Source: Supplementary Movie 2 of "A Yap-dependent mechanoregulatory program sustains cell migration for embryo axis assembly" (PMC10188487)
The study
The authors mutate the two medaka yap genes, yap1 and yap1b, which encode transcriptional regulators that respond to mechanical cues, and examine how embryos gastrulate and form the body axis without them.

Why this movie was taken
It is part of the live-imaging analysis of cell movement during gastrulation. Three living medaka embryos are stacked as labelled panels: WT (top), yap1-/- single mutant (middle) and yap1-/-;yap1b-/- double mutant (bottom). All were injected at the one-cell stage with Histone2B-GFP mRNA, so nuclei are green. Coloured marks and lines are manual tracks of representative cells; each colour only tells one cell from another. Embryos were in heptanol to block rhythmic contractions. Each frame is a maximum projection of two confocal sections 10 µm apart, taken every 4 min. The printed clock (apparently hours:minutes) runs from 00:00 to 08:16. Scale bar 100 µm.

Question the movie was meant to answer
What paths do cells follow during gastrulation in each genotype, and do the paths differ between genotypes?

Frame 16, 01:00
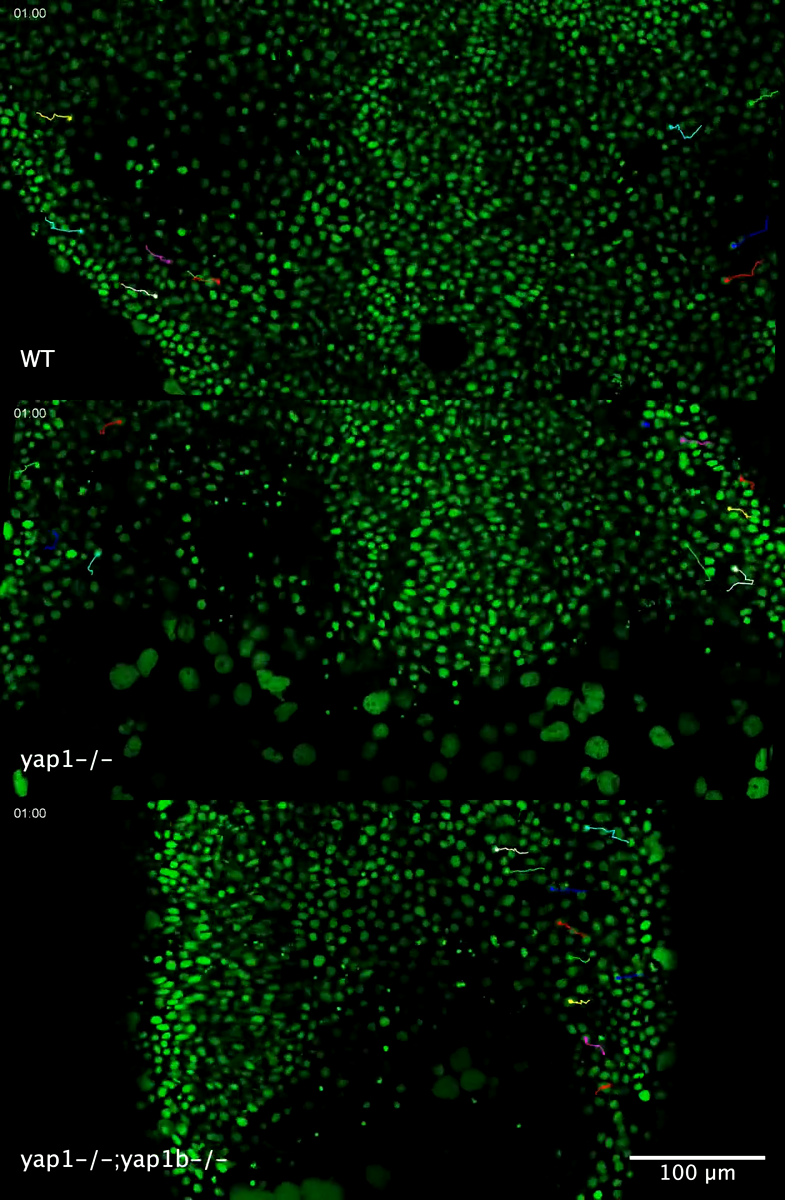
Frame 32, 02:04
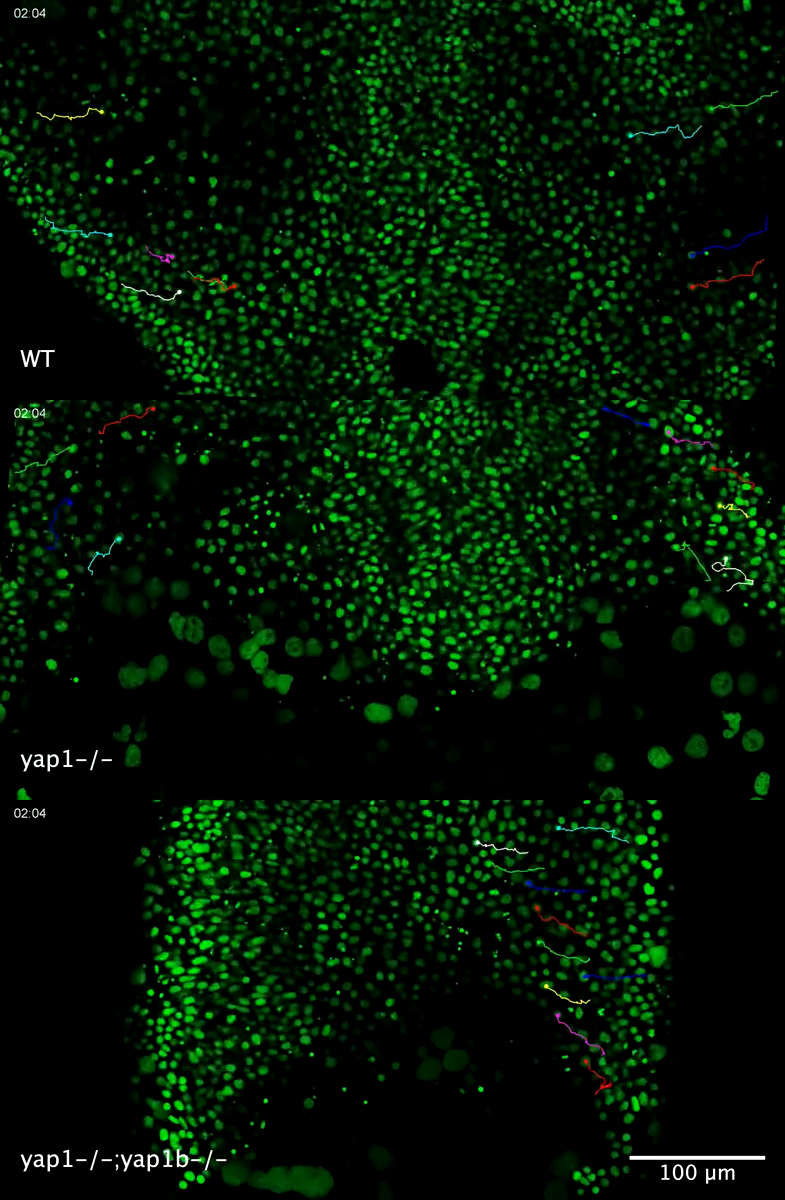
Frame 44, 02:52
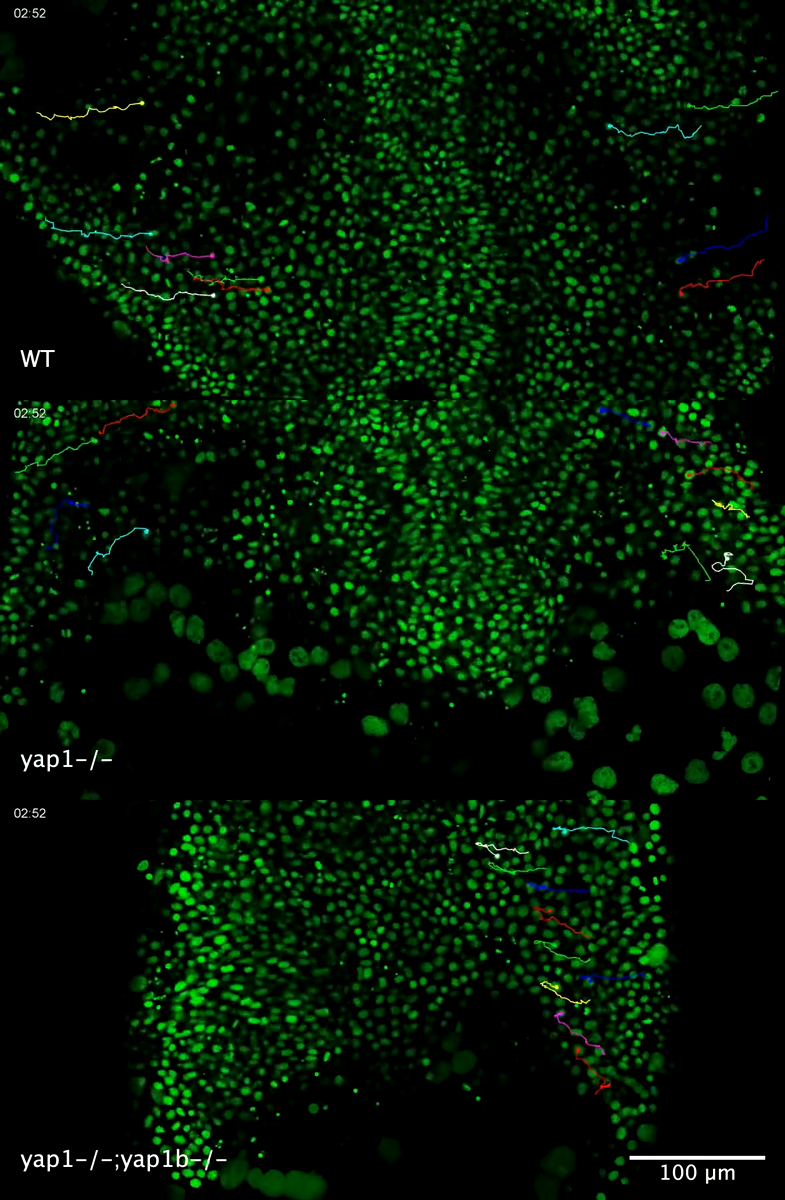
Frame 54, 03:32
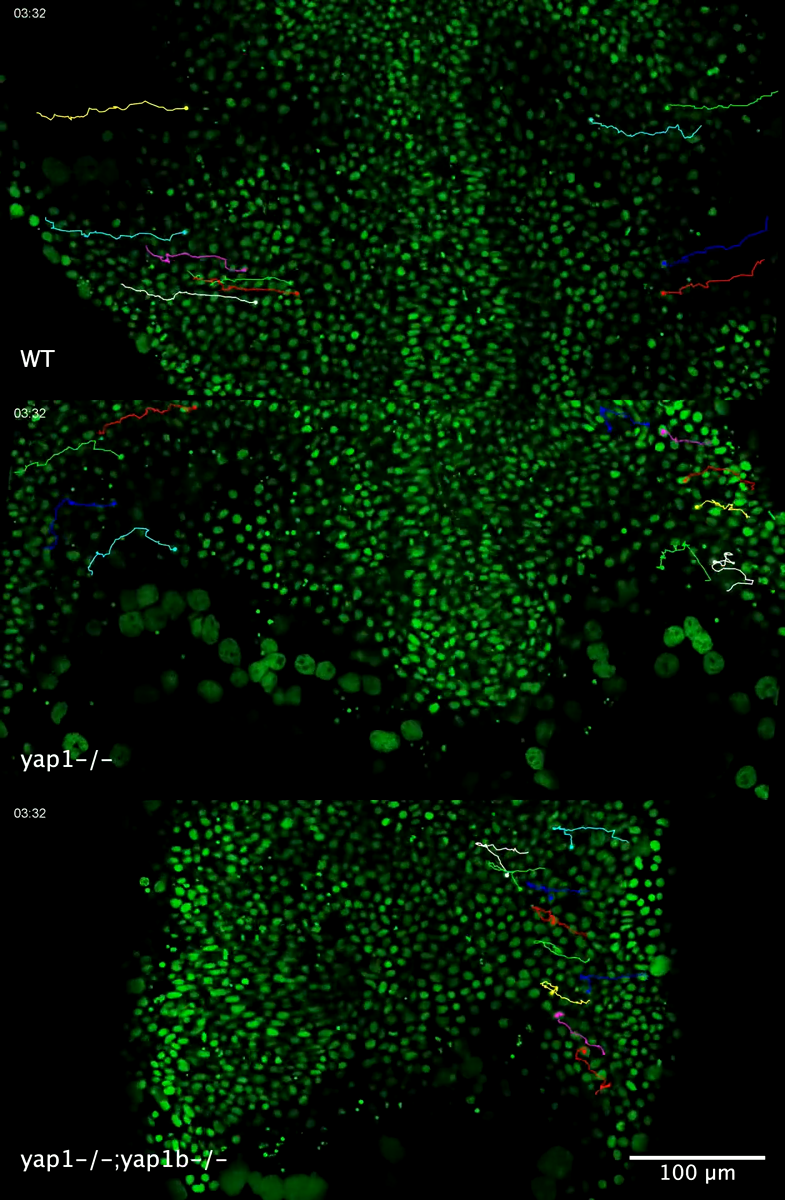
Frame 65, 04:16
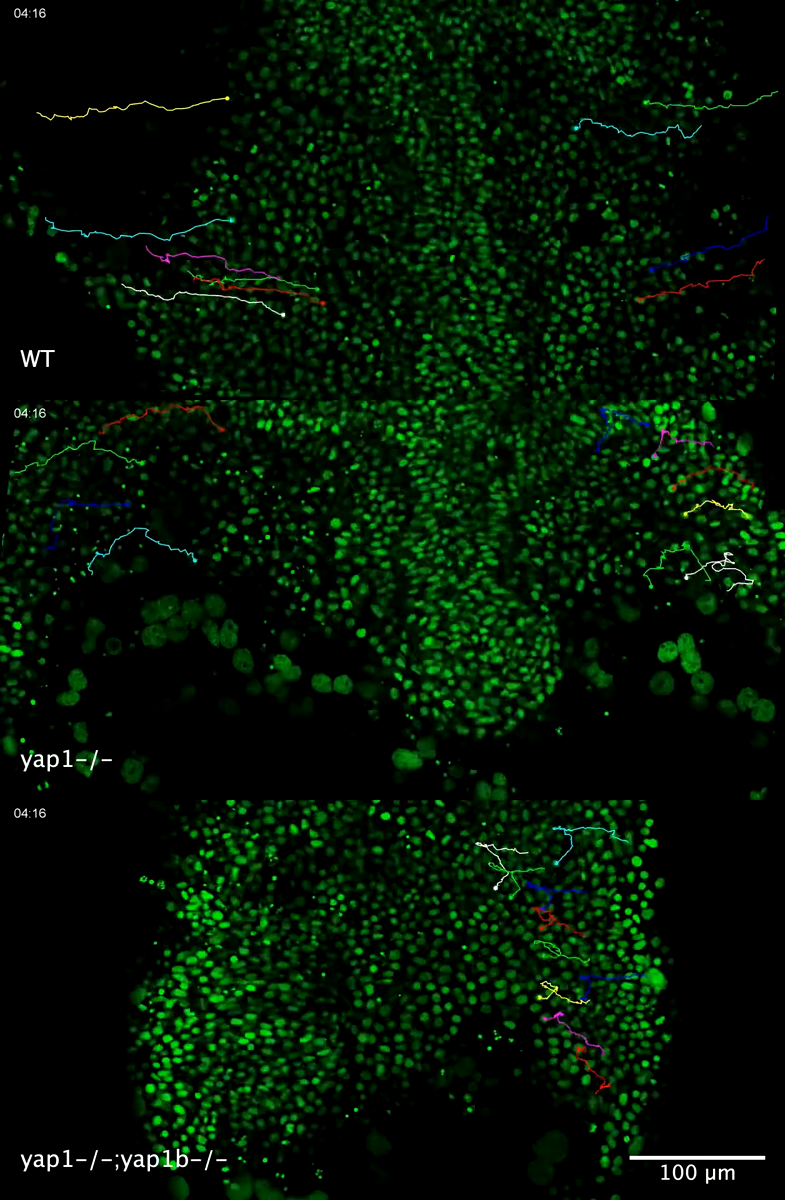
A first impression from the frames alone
The double-mutant sheet swings toward one flank and carries tracked cells backward. Seen: after two hours of inward progress, the tracked cells stop or reverse while nuclei in the middle and on the untracked side move the same way, and farther. Movement fades to almost nothing at the tracked outer edge. Inference: the reversal is a tissue-scale displacement, so these tracks zigzag partly because the sheet is poorly anchored or pulled unequally, and not only because cells misread direction. Established for zebrafish, as cited in the summary: loss of Yap1 and Wwtr1 impairs fibronectin assembly, which would fit weak anchorage. Rolling or tilt of the embryo is the main alternative, though the fixed outer edge and smaller yolk-nucleus shift argue against simple rigid drift.

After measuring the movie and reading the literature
Mutant embryo's tissue sways, reversing its cell tracks
In one fish embryo lacking both yap genes, most of the imaged tissue shifted sideways for about half an hour to an hour and carried the marked cells backward, although over eight hours its two sides still drew closer together.

A cell track that turns back can mean that the cell lost its way or that the tissue carrying it moved. In the one double-mutant embryo filmed here, the reversal between about 02:20 and 03:30 is mainly the second. The cause of that tissue movement is untested: there is no replicate, outside reference or full depth stack.

I linked nuclei across the panel without using the authors' marks. In frames 35-44 the sheet moved toward the tracked flank by 25-26 µm left of centre, 14 µm nearer the tracked cells, and almost nothing at either outer edge (430 nuclei). In the tracked zone 94% of 150 nuclei went outward, and neighbours account for 94% of the motion. An imposed shift was recovered at the edges as well, so their stillness is not a measuring fault. An opposite swing occurred in frames 12-20. WT and single mutant never had more than 19% and 27% of one side going outward.

Tissue-scale displacement is therefore supported; weak anchorage is not. Five of five clear yolk nuclei moved in the direction of their nearest cells, most by a similar amount. A broader search found the same direction for 13 of 13 large objects, though 8 lagged slightly. All lie in the lower sheet, so slip beneath the upper, fastest part is unknown.

Simple rigid motion fits poorly (R2 0.17-0.63 against 0.79 for a smooth field), and tissue stretched on the left and shortened on the right. But embryos were freed from the chorion and placed in a dish with no embedding mentioned. Rolling or torsion with edges held, and unequal pull by the flanks, both remain open.

How far does this affect the published tracks? Omitting frames 35-53 raises right-side persistence from 0.62 to 0.83; none of 65 other windows of that length does so (0.51-0.62). On the untracked left it falls from 0.37 to 0.26. Single nuclei after a crude sway correction reach 0.50-0.62, against 0.90-0.93 in WT. Over 8 h the two sides approached in 36 of 36 group choices, by 81-130 µm, against 267 µm in WT. During the swing itself approach continued in only 26 of 36. So slow, less persistent convergence survives here, while the right-side zigzags exaggerate it.

Fig. 2C shows the hooked tracks at 4 h, but no passage I found describes the swing or corrects for it. Medaka yap mutants are known to collapse under gravity, so a sagging embryo is plausible but not shown.

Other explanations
1. Rolling, torsion or settling of a dechorionated embryo (about 45%; a possible cause within the best explanation). For: Methods state chorion removal and transfer to a Petri dish, and the passages found mention no agarose for these films; yolk nuclei share the motion; coupled up-then-down motion. Against a simple rigid form: R2 0.17 for in-plane translation/rotation, 0.24 for a sphere of assumed 500 µm radius, 0.63 for a 198 µm cylinder plus rotation, 0.79 for a free smooth field; off-centre peak and real stretch and compression. A fixed outline is not evidence against rolling, and two sections cannot follow motion along z.

2. Unequal, out-of-phase pull or push by the two flanks (about 30%). For: left stretches, right shortens; left cells move inward 14 µm while right cells move out 10 µm. Against: lower yolk surface moves too; the left group itself goes backward in frames 12-20. No laser cut or tension measure.

3. Weak sheet-yolk anchorage through poor fibronectin (about 15%). For: fibronectin defects known after Yap loss; 8 of 13 large objects lagged slightly. Against: 5 of 5 clear yolk nuclei move with their neighbours, median slip small. NOT TESTED under the upper sheet, where motion is greatest: no yolk nuclei are visible there. No matrix marker.

4. Residual rhythmic contraction despite heptanol (about 10%): no steady period seen; untested at 4-min sampling.

5. Stage drift or shared instrument event (under 5%): edges still; WT-double mutant correlation 0.53, surrogate p = 0.16.

6. Independent loss of direction as the sole cause of the reversal (under 5%): neighbours account for 94% of motion.

Items 1-4 concern cause and may overlap.

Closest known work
Nearest, opened: PMC10188487 (source): same embryo and tracks; reports lower persistence and displacement as cell properties. Left as new: the reversal in this panel is shared by almost all nuclei around the tracked cells, on both sides of the sheet, and accounts for much of the tracked-side loss of persistence.

PMC5923377 (opened; review covering the medaka hirame yap mutant): collapse toward gravity, lower tissue tension, punctate fibronectin. Same: yap-mutant medaka tissue does not withstand external force. Differs: progressive flattening, not a reversible swing during gastrulation.

PMC5773182 (opened): zebrafish yap1;wwtr1 mutants have impaired fibronectin assembly, but no differences during gastrulation or before the 15-16 somite stage, and no gravity flattening. This weakens the anchorage inference.

PMC8481280 (opened): strain and curl maps of normal zebrafish gastrulation, left-right symmetric; the suitable method, not this result.

PMC6023614 (abstract only): MZpitx2c zebrafish, less persistent mesendoderm migration. PMC11831138 (abstract only): asymmetric bilateral flows in normal chick.

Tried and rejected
- First block matching produced no flow result; replaced by FFT correlation and nuclear linking.
- Layer hypothesis: brightness as a depth proxy did not sort moving from still nuclei (r -0.23 to 0.44).
- Shared event with WT: WT left side surges in about frames 37-57, but correlation is not above surrogates (p = 0.16).
- 'The gap keeps closing during the swing' (8 µm/h): withdrawn as a firm claim, since 10 of 36 group choices show no closing or widening; the widening share of 20-min windows is 3% (median) but up to 24%.
- Group-mean persistence after sway removal (0.97): nearly automatic because left and right become mirror images; not used.
- Dropping swing frames as a general rescue: works on the right only; left falls to 0.26; yap1-/- hardly changes, 0.66 to 0.68.
- Yolk objects outside the swing: agreement with neighbours is good in frames 12-20 (12 of 13 same sign) but poor when motion is small (frames 4-12, 20-36), and 2 of 13 oppose their neighbours in frames 44-52.
- Nine literature searches found no report of the swing.

